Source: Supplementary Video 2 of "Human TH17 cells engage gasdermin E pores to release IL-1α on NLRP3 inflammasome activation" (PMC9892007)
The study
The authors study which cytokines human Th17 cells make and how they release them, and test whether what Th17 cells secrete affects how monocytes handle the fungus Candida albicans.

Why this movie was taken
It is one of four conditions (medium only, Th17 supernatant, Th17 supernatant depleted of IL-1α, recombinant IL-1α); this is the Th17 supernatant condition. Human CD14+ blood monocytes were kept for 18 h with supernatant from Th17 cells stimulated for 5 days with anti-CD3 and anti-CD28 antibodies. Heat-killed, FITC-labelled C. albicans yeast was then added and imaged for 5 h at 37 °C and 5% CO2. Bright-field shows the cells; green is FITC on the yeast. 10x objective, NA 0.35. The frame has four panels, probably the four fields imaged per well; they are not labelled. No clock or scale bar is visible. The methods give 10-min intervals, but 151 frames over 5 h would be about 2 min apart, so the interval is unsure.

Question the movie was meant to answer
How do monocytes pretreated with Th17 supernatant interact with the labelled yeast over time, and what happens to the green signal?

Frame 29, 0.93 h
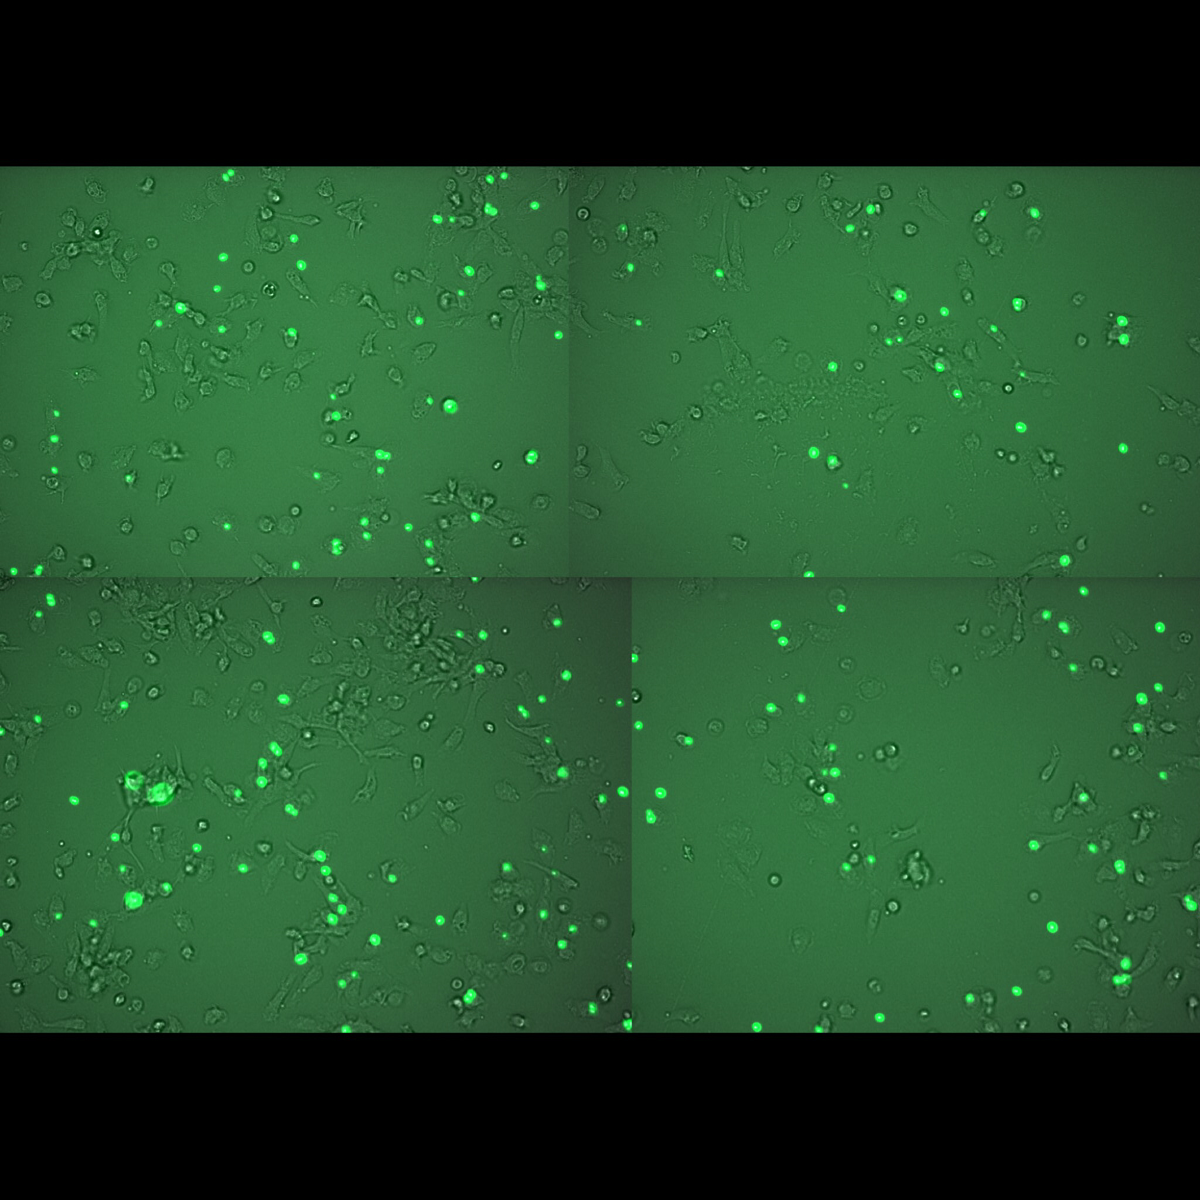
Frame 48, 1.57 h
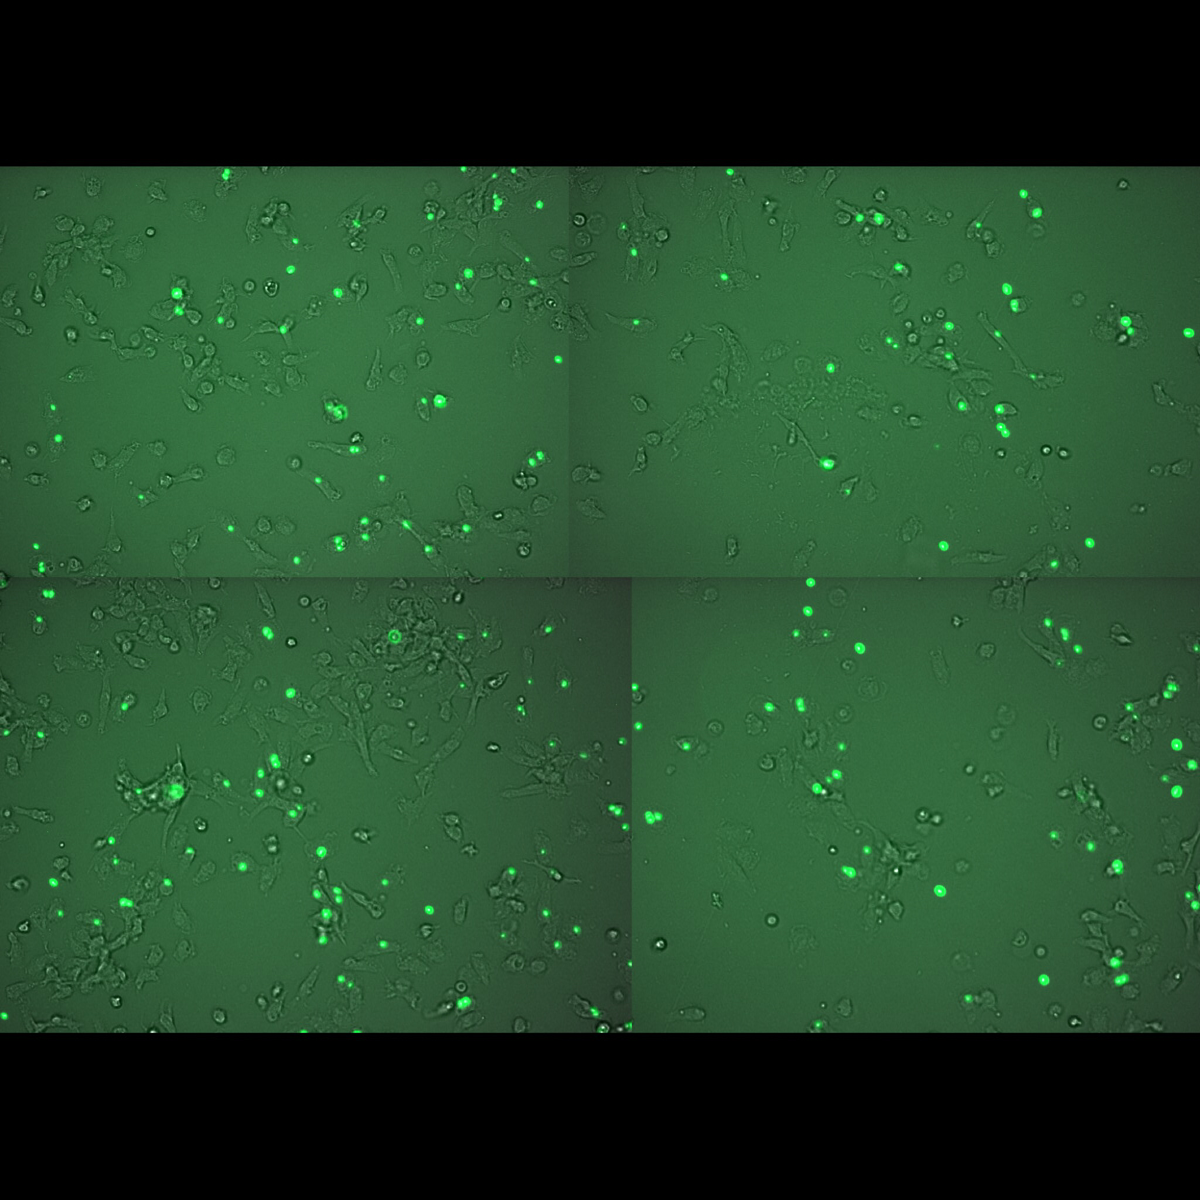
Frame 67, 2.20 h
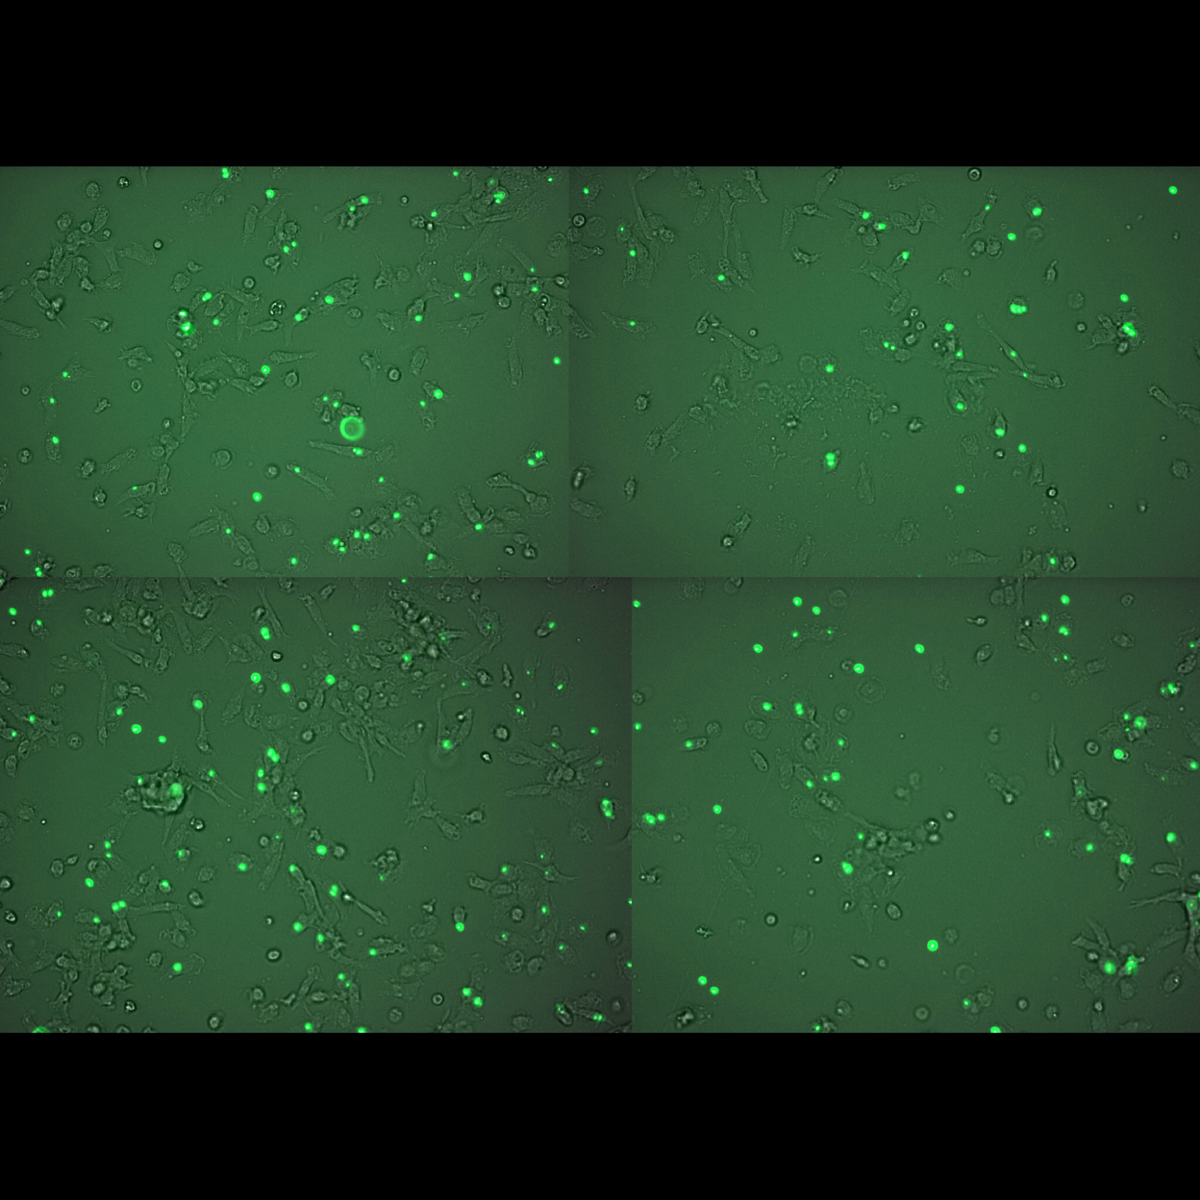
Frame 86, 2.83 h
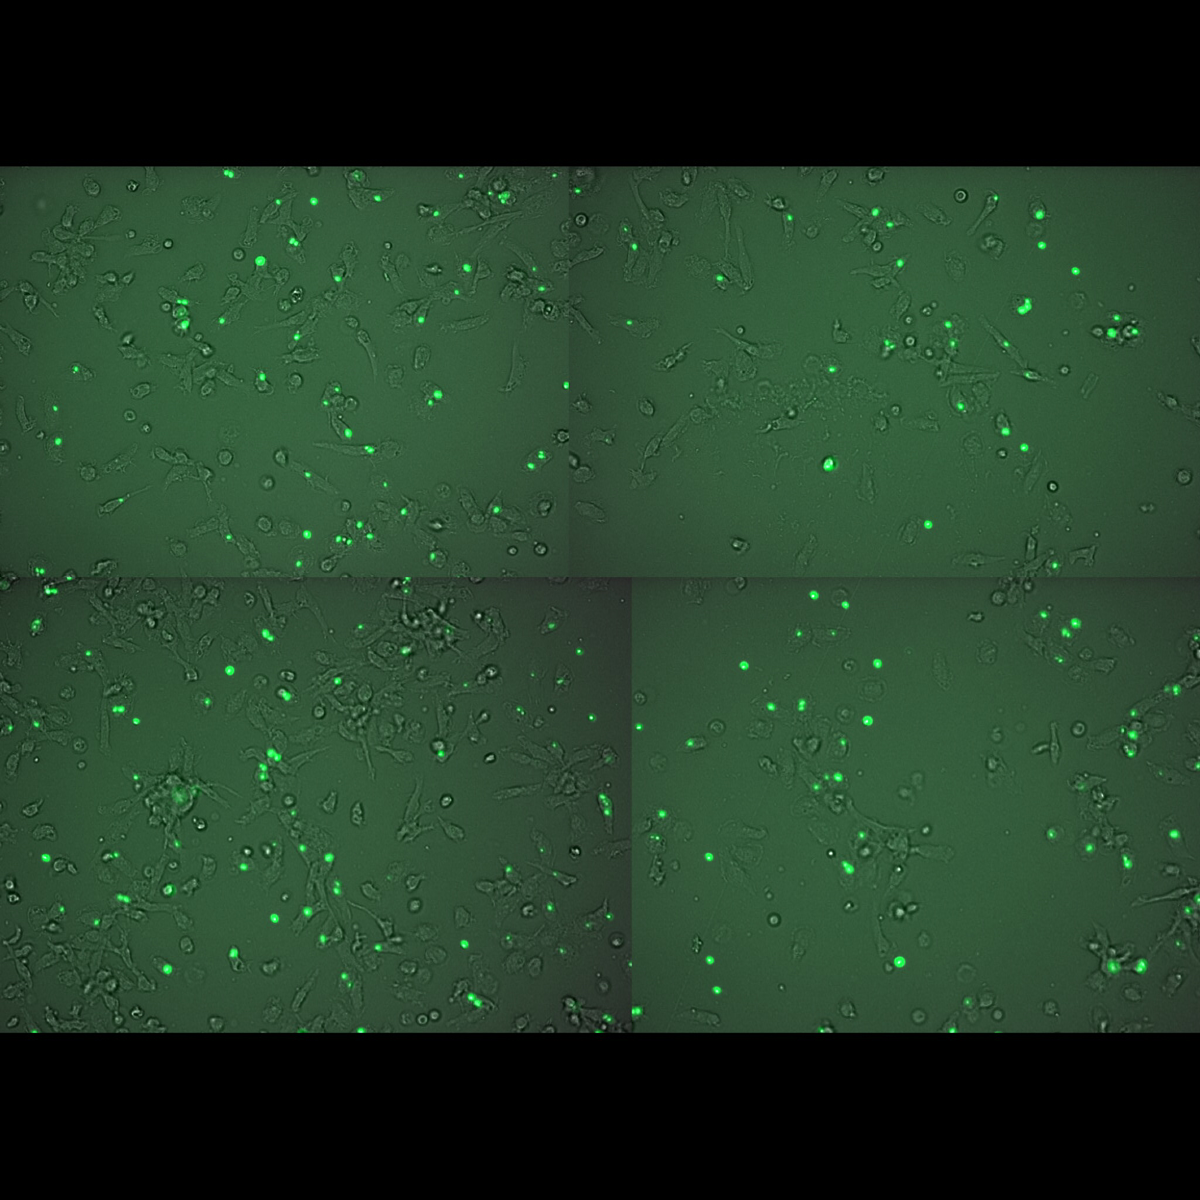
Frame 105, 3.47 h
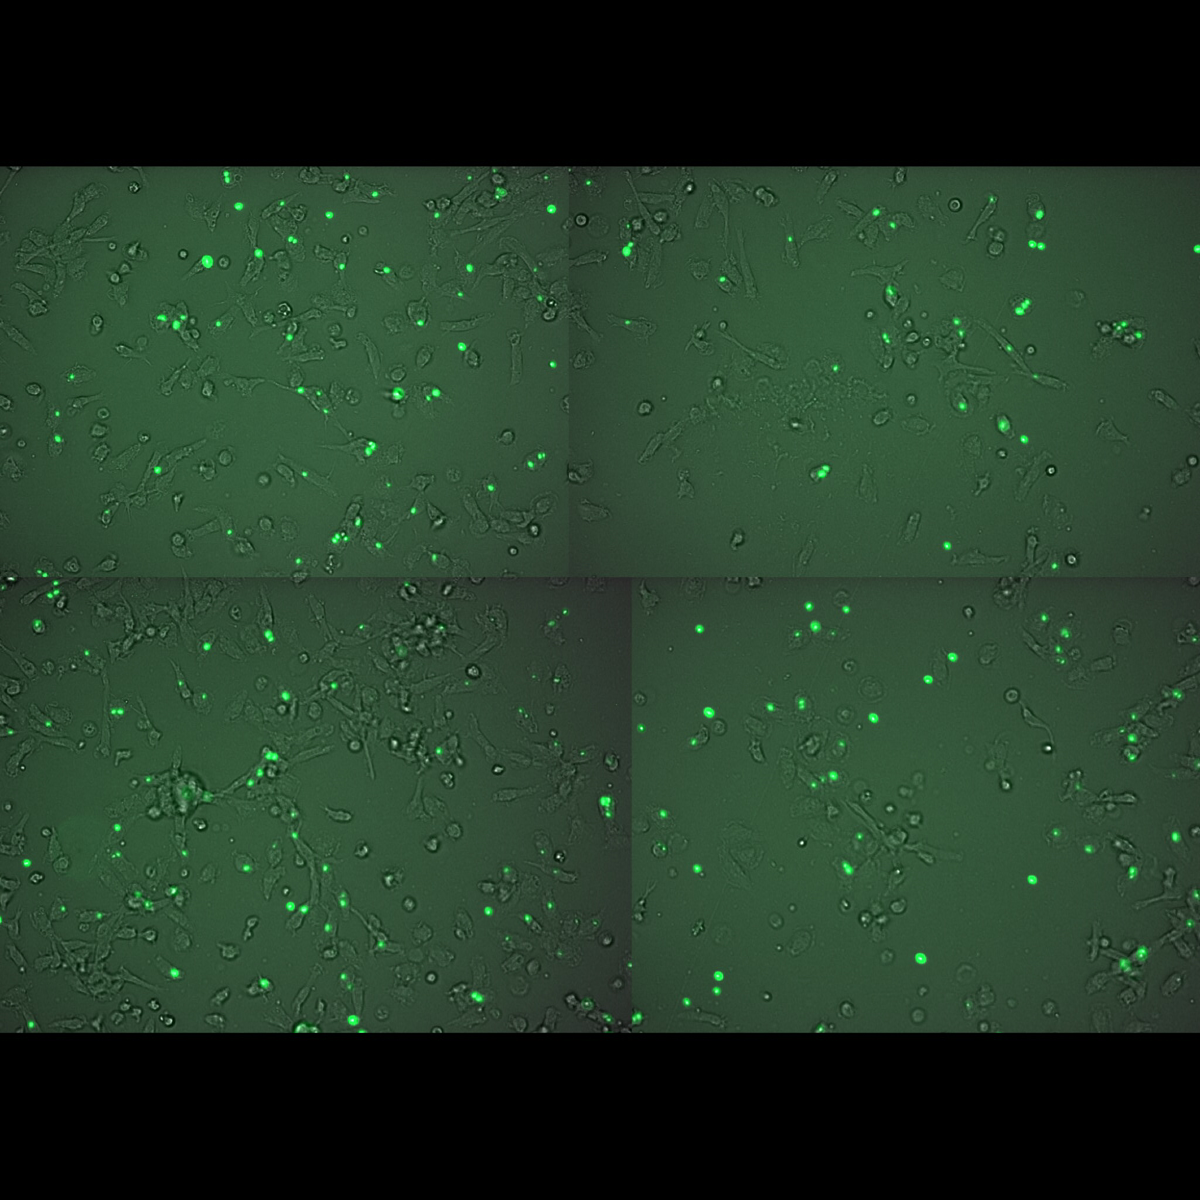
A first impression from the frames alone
A monocyte covers two of three neighbouring yeast, and only those two lose FITC within about 12 min. Seen (earlier notes): two covered yeast shrink to small spots with about 70% less FITC and move off with the cell, while the third beside it stays bright. The third yeast is an internal control against bleaching and a field-wide focus change. Established: FITC dims at low pH, but fresh human monocytes were reported to keep phagosomes around heat-killed Candida near pH 7.7 for 30 min (PMC6405516). Inference: if this is phagosomal dye loss, these pretreated monocytes either acidify faster than fresh ones or destroy the dye by another route such as oxidation. The other abrupt drops (about 1.17-1.37, 3.67-3.80 and 4.33-4.40 h) have similar minute-scale timing but poorer controls.

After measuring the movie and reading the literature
Yeast on a monocyte suddenly lose green dye
When a monocyte drew in two of three touching dye-labelled yeast, those two lost about two thirds of their green light within about six frames while the third stayed bright, and single yeast on cells did the same in at least two cases in plain medium.

What is untested comes first: no pH probe, second dye, inhibitor or z-stack exists here, so internalisation and cause are inferred.

Three touching labelled yeast lie on the sparse lower-right field. From about frame 66 a flat monocyte becomes visible around two of them. Over frames 67-73 those two dim, part from the third and travel off with the cell. Their summed green falls from 10,459 to 3,815, then 3,387, a loss of 64-68%; the third yeast is 13%, then 9%, lower. The loss is a minimum, because the display was saturated before and almost not afterwards. Saturation also explains much of the apparent shrinkage. Bright-field highlights add no green excess, so the remaining spots carry dye. This is one event in one cell.

The neighbour rules out bleaching as the main cause. Defocus needs more care: a lone yeast in the IL-1α-depleted movie drifted out of focus, passed my drop threshold and recovered. It did so as a widening ring. The index pair widens only at frames 67-69, then is compact, sharp in bright-field and still dim at frame 150.

I then looked at every automatic drop. About 10 of 17 in the main movie (229 eligible tracks) are compact, lasting steps, against 2 of 5 in medium (54), about 2 of 8 in the depleted movie (142) and 0 of 7 with IL-1α (71), where rounded, unfocused cells dominate. Reversed in time, the scan gives 6, 1, 1 and 0 rises; the six in the main movie are arrivals of a second yeast or a seam. So the step is not confined to Th17 supernatant, but the support is two cases in medium, and rates cannot be compared.

The paper's '2 h' snapshot resembles frames near 90, which suits 1.3-2 min per frame, not 10. By that eye match the fall takes about 6-12 min.

Acidification is the simplest cause. In mouse macrophages, heat-killed Candida phagosomes acidify in 2-4 min on average. Classical human monocytes were reported alkaline, which speaks against it, but the same paper found acidic phagosomes in non-classical monocytes and several monocyte-derived cells. Oxidative dye destruction would look the same.

The source paper counts FITC-positive cells at 2 h and speaks of 'uptake and elimination'; I found no passage on dye loss. The useful point is a caution: dimming after uptake can look like elimination. The finding is real but a further case of familiar phagosome behaviour. An acid-resistant second dye with bafilomycin or DPI would decide the cause.

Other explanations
Oxidative destruction of fluorescein (e.g. by hypochlorous acid): fits the step and permanence; nothing here separates it from acid. About 20%.
Digestion or stripping of the labelled outer wall: the wider footprint at frames 67-69 is compatible, but the bright-field dots leave focus in the same frames. About 8%.
Lasting displacement in depth: my earlier argument was too strong. One lone yeast in the depleted movie (x 1048, y 940, frames 31-55) went out of focus as a growing ring, fell below my 0.55 threshold and recovered, so defocus can mimic a drop in this measure. The index pair differs: compact, no ring, sharp dots, no recovery. About 8%.
Bleaching, lamp or display change: accounts for at most the neighbour's 9-13%. About 1%.
Tracking swap or merger: the dots are followed frame by frame. About 1%.
Unusually fast acidification caused by Th17 supernatant: not supported; 2 clean steps in medium, and rates cannot be compared.

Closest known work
Nearest: PMC4324242 (opened). Live imaging at 1-min intervals of heat-killed C. albicans in mouse macrophages; acid dye appears after a mean 2.2 or 3.5 min; FITC calibration used for phagosomal pH (data not shown there). Same: killed Candida, minute-scale acidification, FITC as pH-sensitive label. Differs: mouse cells, gain of acid dye rather than FITC loss.
PMC6405516 (opened): human cells, heat-killed C. albicans, SNARF, once a minute for 30 min. Classical monocytes reach about pH 8.5, then about 7.7; non-classical fall below 7.0 after a brief rise at 5 min; 'M2' acidify similarly; 'M0' have both kinds; MoDC are acidic. Differs: IgG-coated yeast; fresh or multi-day cultured cells.
PMC4006850 (abstract only): heat-killed C. glabrata in acidified macrophage phagosomes.
Left as new: only the setting, i.e. a step-like FITC loss on single killed yeast with CD14+ monocytes cultured 18 h, with an adjacent bright yeast as control.

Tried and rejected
Residual green as a bright-field highlight: rejected. Raw automatic counts (17, 5, 8, 7) as event counts: withdrawn. Inspection removed about 7, 3, 6 and 7 as defocus, cell clusters, spot swaps, gradual or ambiguous. My earlier statement that the step occurs in all four conditions is withdrawn: no clean case in IL-1α. My earlier 'at least 3' in medium is cut to 2.
Time-reversed rises: 6, 1, 1, 0. All 6 in the main movie, viewed in a check, look like a second bright yeast arriving or a seam, so linking errors do occur at about one third of the raw drop count. The 2-6 frame fall times in a check come from the unfiltered 17 and are not used as evidence.
Comparing rates between conditions: abandoned; tracking yield, density, focus and display differ and intervals are unverified. Separate intensities for the two merged yeast: unstable split, so only their sum is used. My labels of clean versus unclean were by eye and not blinded.

